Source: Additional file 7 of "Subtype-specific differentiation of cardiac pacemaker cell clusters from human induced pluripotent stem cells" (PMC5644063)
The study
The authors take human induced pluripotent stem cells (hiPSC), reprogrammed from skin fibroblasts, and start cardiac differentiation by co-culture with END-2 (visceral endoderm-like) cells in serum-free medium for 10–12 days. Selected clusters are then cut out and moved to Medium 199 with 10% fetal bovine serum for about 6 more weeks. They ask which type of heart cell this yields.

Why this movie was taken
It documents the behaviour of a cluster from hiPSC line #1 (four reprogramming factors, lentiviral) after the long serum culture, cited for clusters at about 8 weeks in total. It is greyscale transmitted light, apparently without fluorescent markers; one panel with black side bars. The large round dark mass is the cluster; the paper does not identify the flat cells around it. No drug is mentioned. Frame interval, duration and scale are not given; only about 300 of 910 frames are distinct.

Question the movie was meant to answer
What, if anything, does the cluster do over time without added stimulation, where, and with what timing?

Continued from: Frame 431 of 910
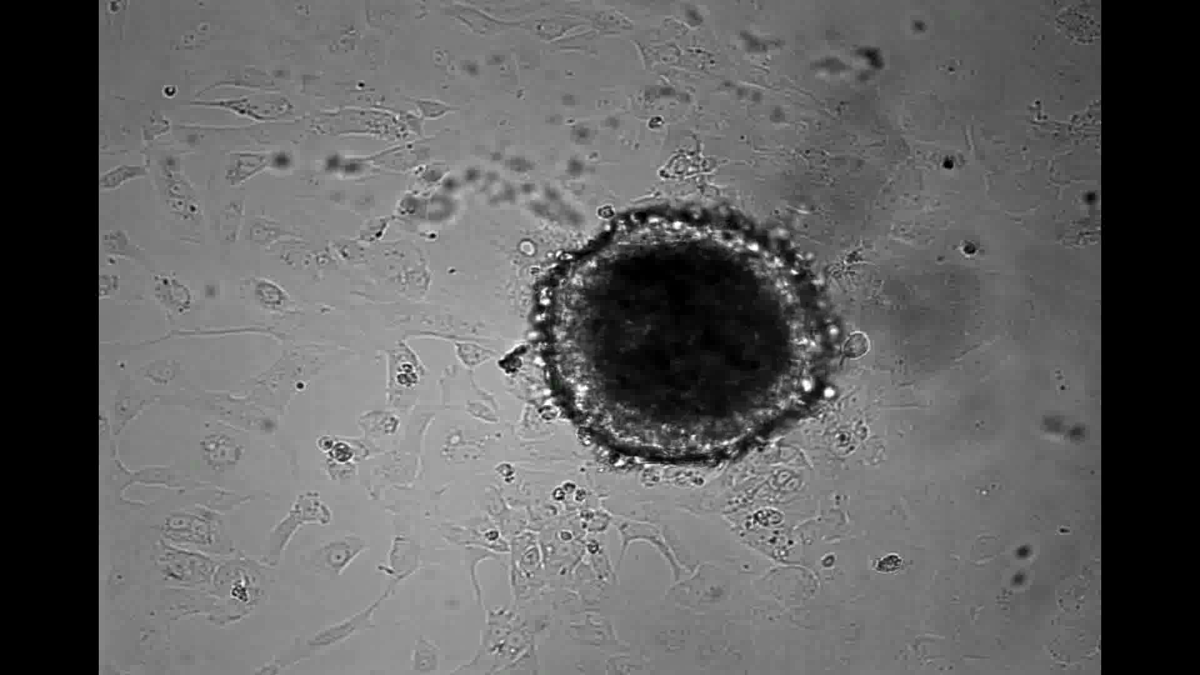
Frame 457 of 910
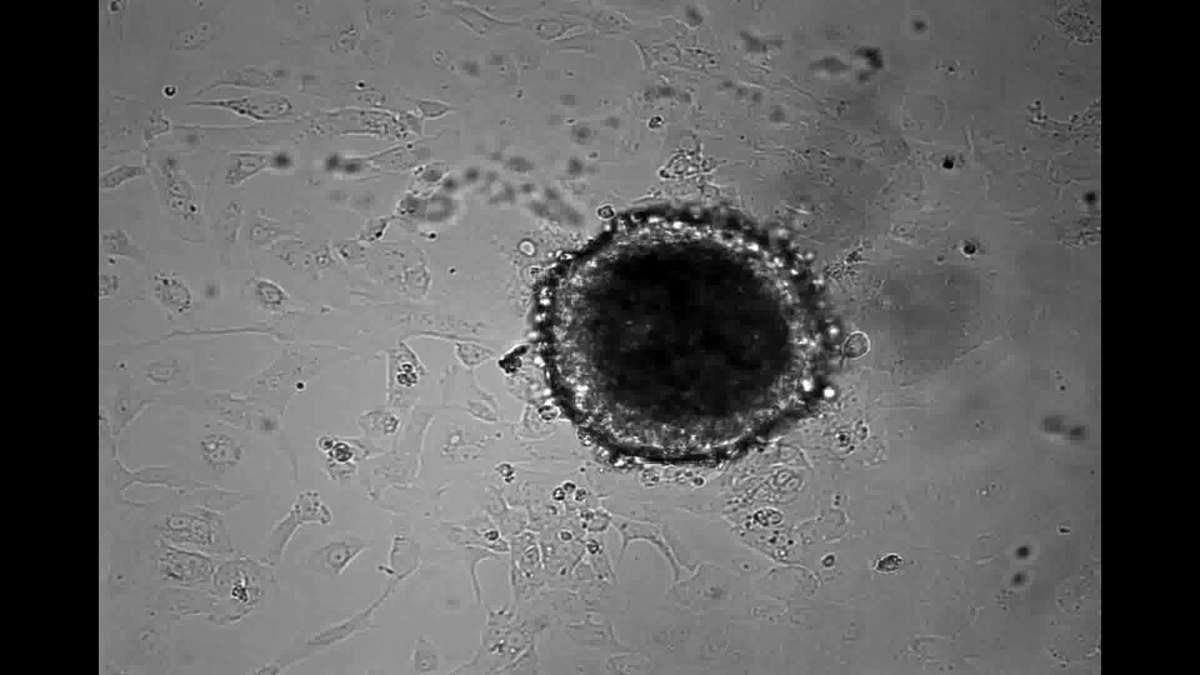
The cluster beats once, starting near frame 438, and is back in its resting shape at frame 457. Frame 444 catches it partway through the recoil. The beat comes about 20 frames after the previous one, so the slightly long gap before it is made up and the rhythm stays on its earlier course. A true pause in firing would normally reset the rhythm and delay every later beat; this did not happen, which favours a steady clock over a missed or delayed beat.

The rest of the interval is the still phase, in which muscle cells are presumably at low calcium and any pacemaker depolarisation is invisible.

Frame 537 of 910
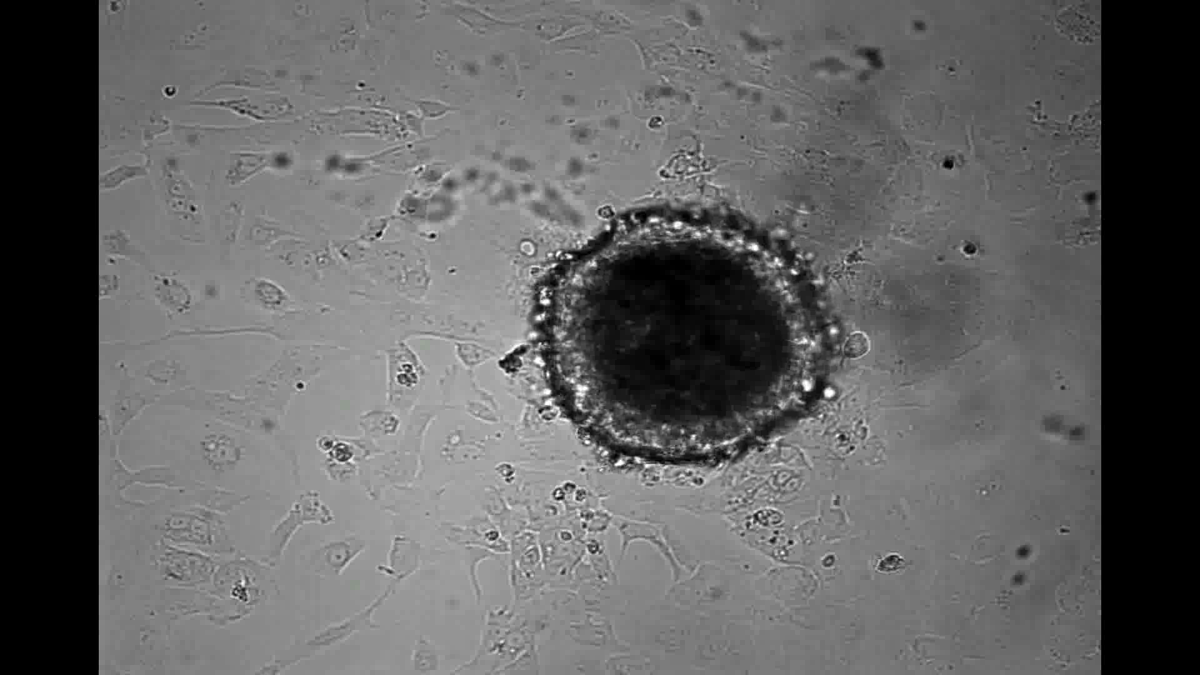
The cluster contracts four times, starting near frames 460, 480, 504 and 524, and is relaxed at frame 537. The frame 510 image catches it during relaxation, while frames 497 and 524 fall just between beats. Each beat again swings the side away from the dark fragment inward with its rim, and tugs the attached fragment toward the cluster.

This longer stretch shows the rhythm well: the four beats are 20 to 24 frames apart, with the same size and the same resting shape between them. Twenty-five beats now average 21.7 frames. Nothing suggests bursts, skipped beats or failed conduction. Every impulse seems to reach the whole muscle mass, as expected if gap junctions keep the cells well coupled after weeks in serum. Neither calcium nor voltage is imaged, so coupling remains an inference from the joint movement.

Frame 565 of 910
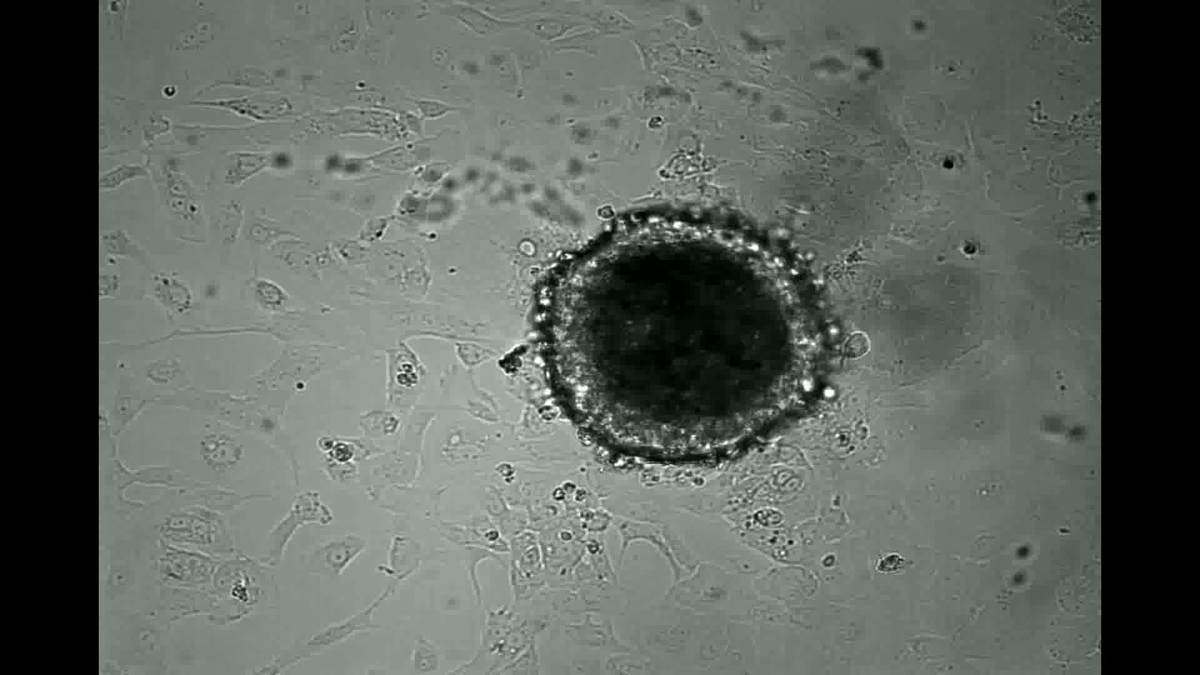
The cluster beats once, starting near frame 546, and is at rest at frame 565. The beat comes 22 frames after the previous one and has the usual size. The side away from the dark fragment swings in quickly, the recoil is nearly complete within about 12 frames, and the tissue then lies still, waiting for the next impulse.

The fragment and the cells stuck to the margin follow the beat, while flat cells lying clear of the cluster do not. They neither contract on their own nor shorten with the cluster, which fits their being non-muscle cells, although muscle cells without electrical contact to the cluster could also be still.

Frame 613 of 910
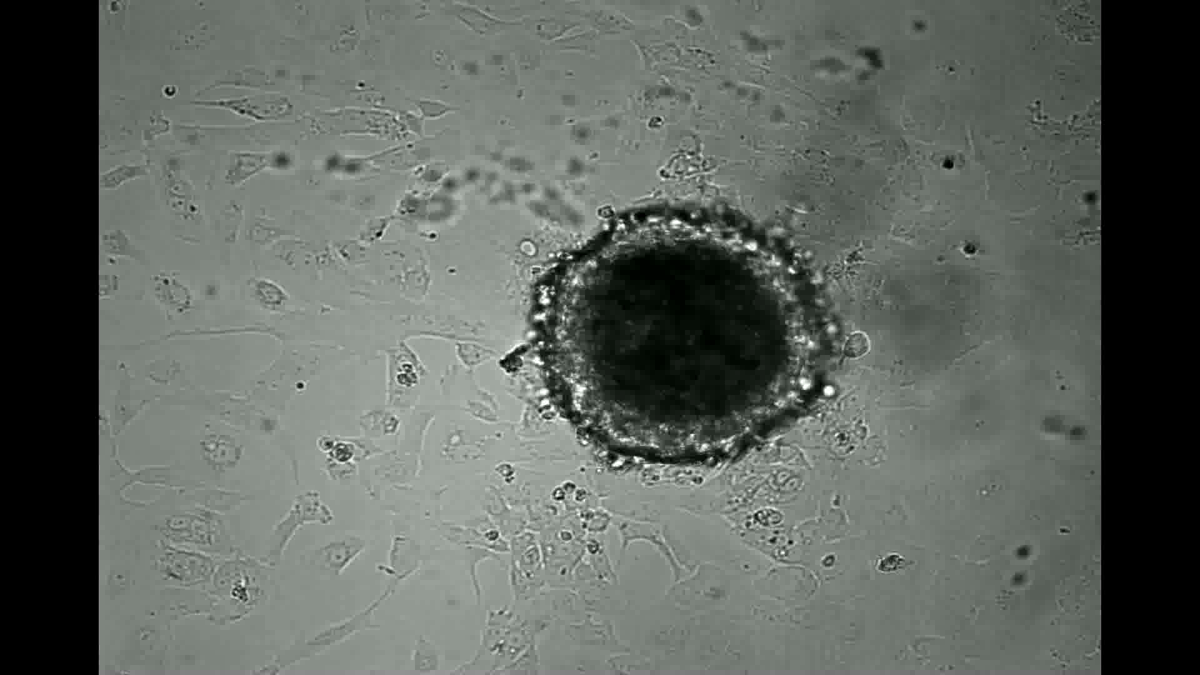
The cluster contracts three times, starting near frames 570, 588 and 612, so frames 589 and 613 both show it contracted and frame 605 shows it relaxed. The side away from the dark fragment and its rim swing inward by a little over 1% of the core's width. The opposite margin bulges slightly outward in places, while the fragment itself is drawn in.

These opposite movements at one margin suggest that the contracting mass is shifted or squeezed toward its more firmly held side, with local attachments pulling back. Uneven muscle inside the cluster would do this; so would uneven attachment to the dish.

Spacings of 18 and 24 frames average 21, and the slow image refresh explains the difference. Twenty-nine beats now keep a mean of 21.7 frames, so the rhythm is regular, with no sign of clustering. It supports spontaneous activity, but not yet a pacemaker identity.

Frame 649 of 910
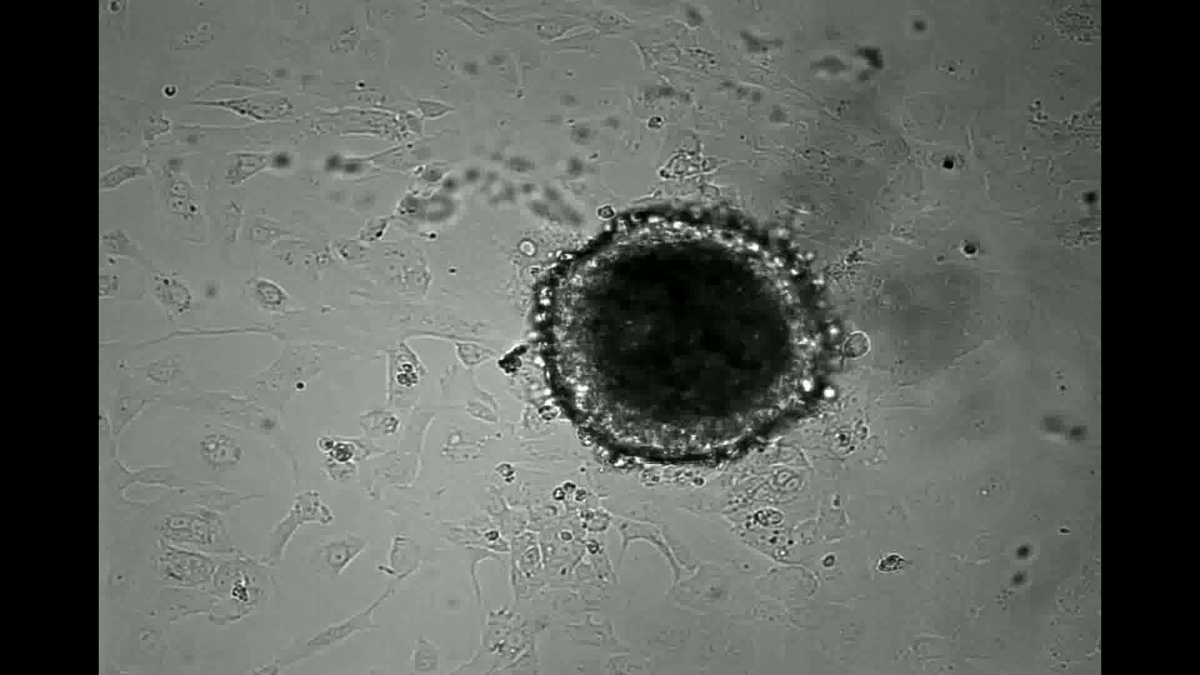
The cluster relaxes from the beat begun near 612 and contracts once more, starting near frame 632. At frame 619 the first recoil is nearly complete, frame 637 catches the next contraction as it relaxes, and at frame 649 the tissue is at rest. The beat at 632 looks a little smaller, but no fresh image falls exactly on its peak, so weaker muscle output need not be inferred.

The quick shortening and slower return repeat the earlier time course. In known cardiac muscle, calcium re-uptake into the sarcoplasmic reticulum and extrusion by sodium-calcium exchange set the speed of that return, and recoil of the stretched matrix helps. Since relaxation is finished well before each new beat, contractions do not fuse at this rate. The rhythm continues on schedule.

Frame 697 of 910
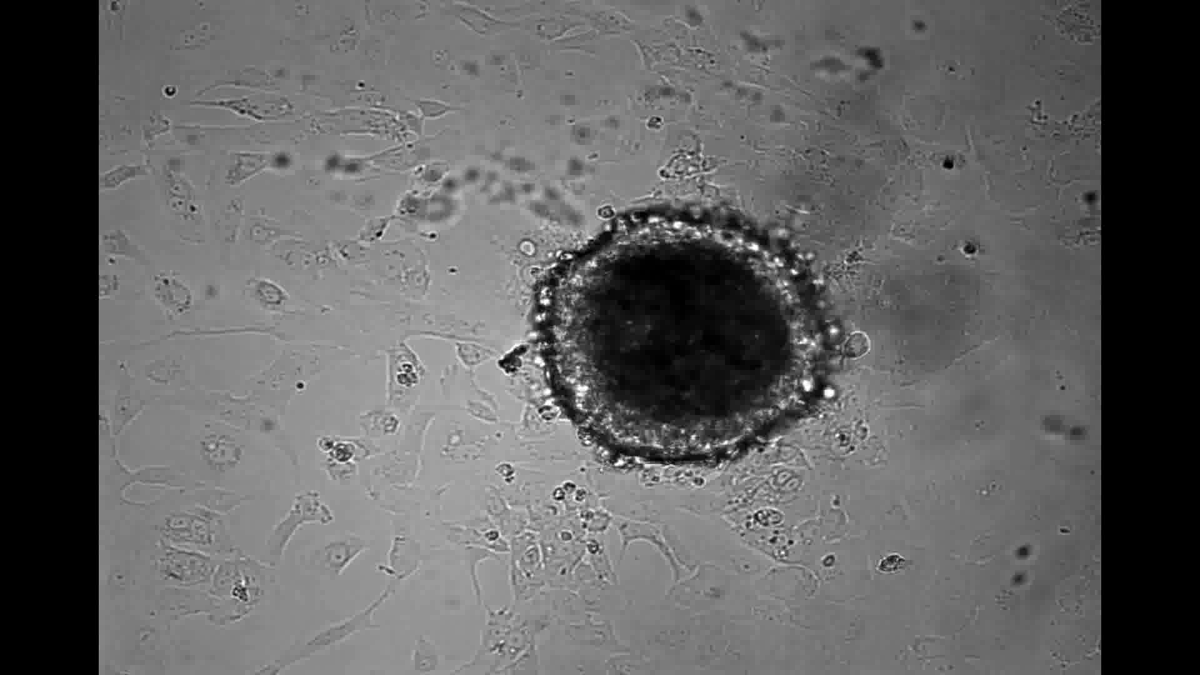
The cluster contracts twice, starting near frames 654 and 675, and is at rest at frame 697. The beats are about 21 and 22 frames after the ones before them, and both have the usual size. Frames 665 and 689 fall in or near the still phase, when the recoil is over.

Thirty-two beats have now passed at a mean of 21.6 frames. Neither the spacing nor the size shows a trend, so the firing site is neither tiring nor speeding up, and the muscle keeps responding to each impulse. Such steadiness is expected when the slow depolarisation that sets the pause is stable. It could come from nodal-type cells or from immature cells: in other hiPSC-derived cardiomyocytes, spontaneous firing and high HCN4 occur together with the strong sodium current of working muscle [PMC8699770].

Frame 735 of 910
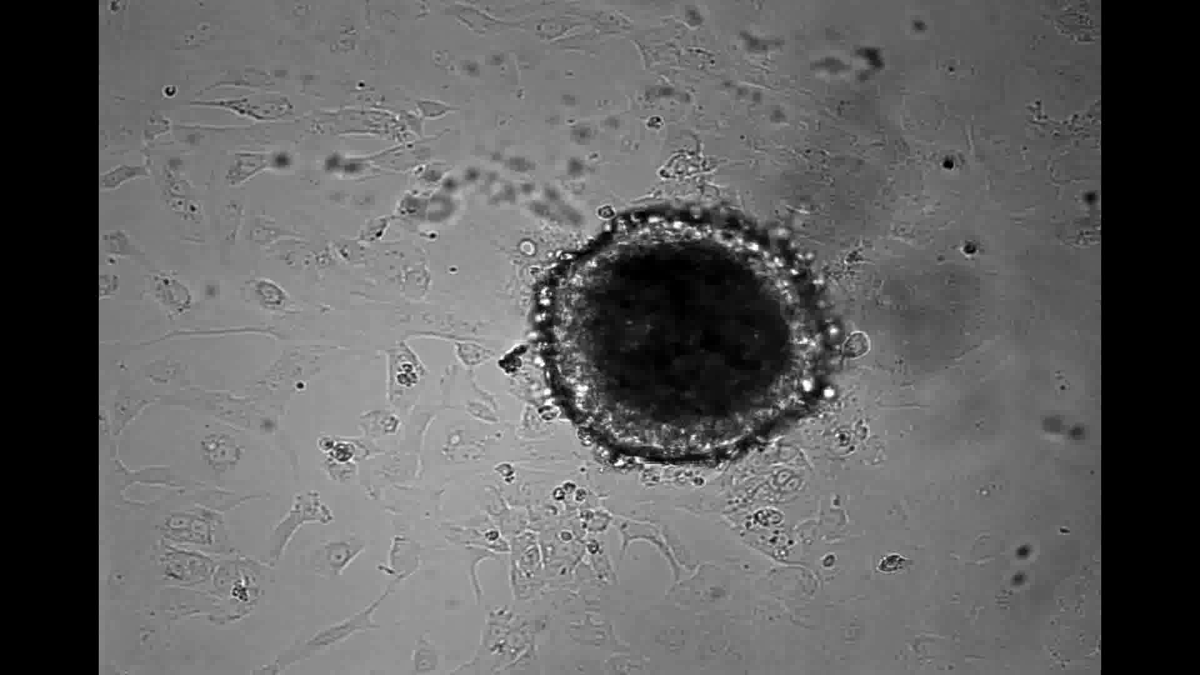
The cluster contracts twice, starting near frames 698 and 718, and has relaxed by frame 735. Frame 703 shows it contracted and frame 710 almost recovered. Both beats are full-sized: the side away from the dark fragment swings in with its rim, the fragment is drawn toward the cluster, and cells lying clear of it stay still.

The two beats are about 20 frames apart, close to the mean of 21.7. The muscle therefore responds to every impulse, and the whole mass takes part each time. No stimulus is mentioned, so the source is probably inside the cluster. The movement alone cannot say whether nodal-type cells or immature working cardiomyocytes fire first.

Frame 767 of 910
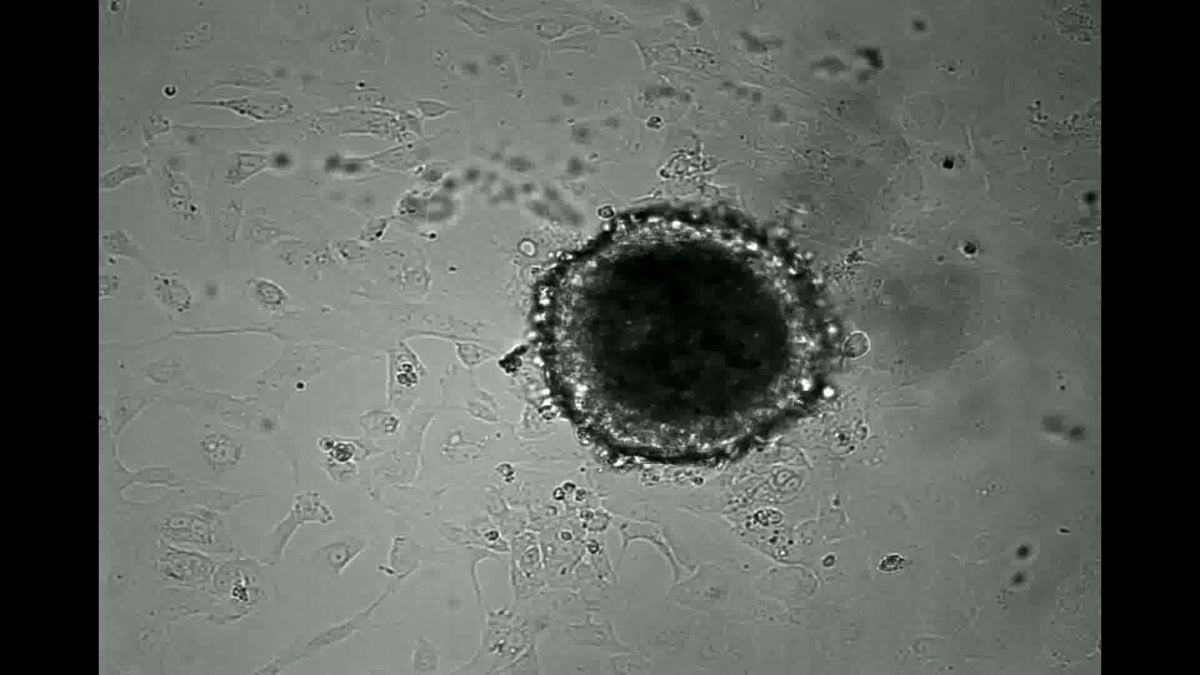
The cluster contracts twice, starting near frames 744 and 764. At frame 751 it is finishing the recoil from the first beat, by frame 756 it is at rest, and at frame 767 it is partly contracted in the second. The spacing before the first is about 26 frames and before the second 20, so the sequence stays on its earlier course.

During recoil the two sides of the core do not return at quite the same speed: on average over the beats seen, the side away from the dark fragment is halfway back about 6 to 7 frames after the start, and the fragment side about 8. Slower return where the tissue is held or squeezed would be a mechanical explanation; slower calcium removal in that part is another. The difference is small and near the limit set by the image refresh.

The beats remain full contractions of the mass, not local twitches.

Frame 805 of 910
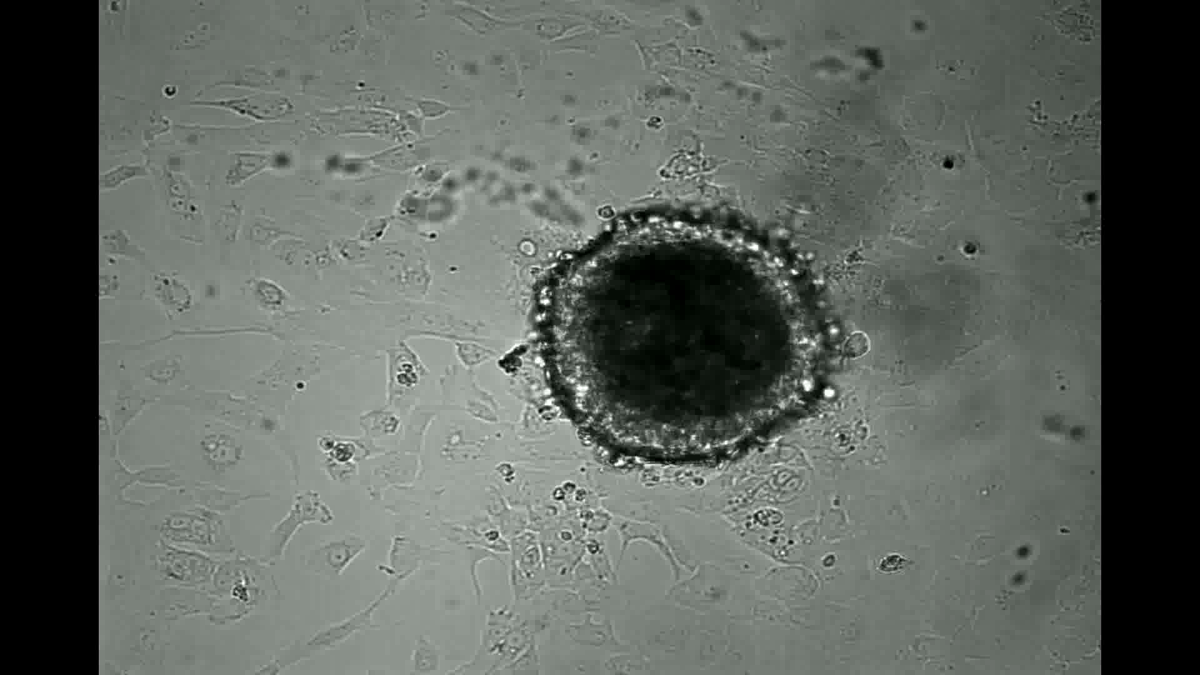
The cluster finishes relaxing from the beat begun at 764 and contracts once more, starting near frame 786. It then lies still to frame 805, about when the next beat would be due. The beat at 786 comes 22 frames after the previous one, with the usual inward swing of the side away from the dark fragment and the usual slower recoil.

Thirty-seven beats now keep a mean spacing of 21.7 frames. The stillness before frame 805 is the ordinary gap between beats, when muscle cells are presumably at low calcium and the membrane of the firing cells is probably drifting toward threshold. The interval adds no new behaviour, which itself supports a stable rhythm.

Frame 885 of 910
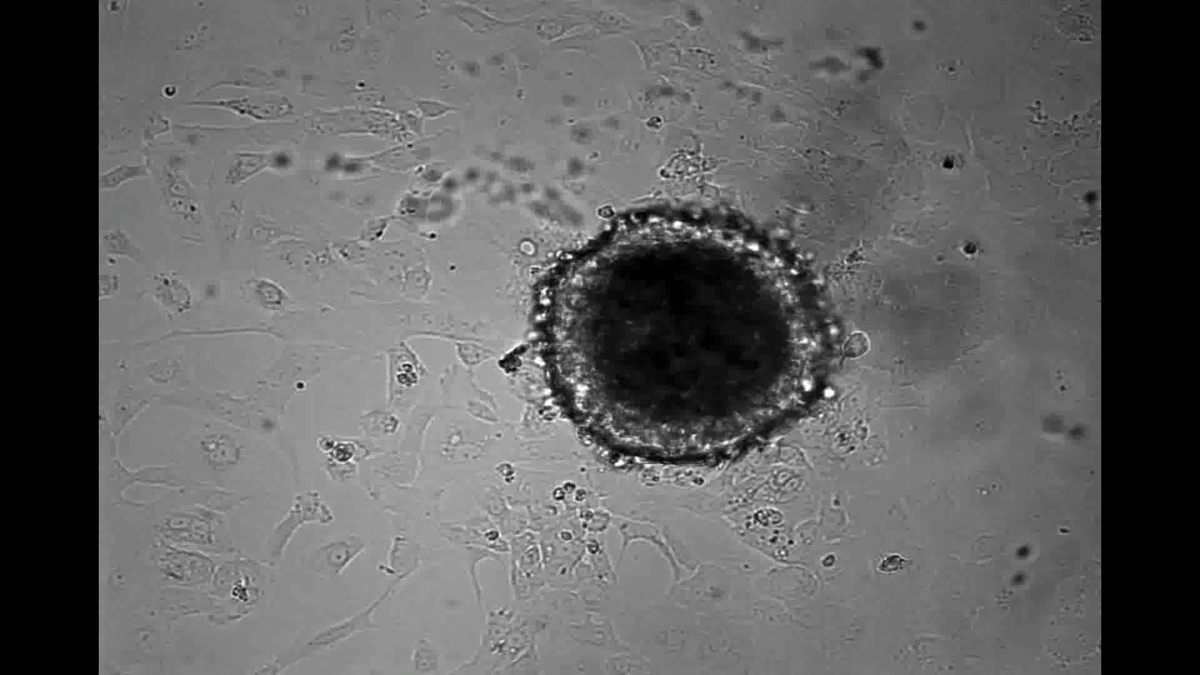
The cluster contracts four times, starting near frames 806, 828, 848 and 872, and is at rest at frame 885. All four beats have the same size and direction as those at the start, with spacings of 20 to 24 frames. The side away from the dark fragment swings in with its rim, cells stuck to the margin are tugged, and cells lying clear of the cluster stay still.

After 41 beats the rhythm has not drifted. The beats stay within about 3 frames of an even spacing of 21.7 frames, which is no more than the coarse image refresh can produce. The core also returns to the same outline each time, so the aggregate is neither compacting nor coming apart. Steady, synchronous, apparently spontaneous contraction is what the tissue does; which cell type starts it cannot be read from movement.

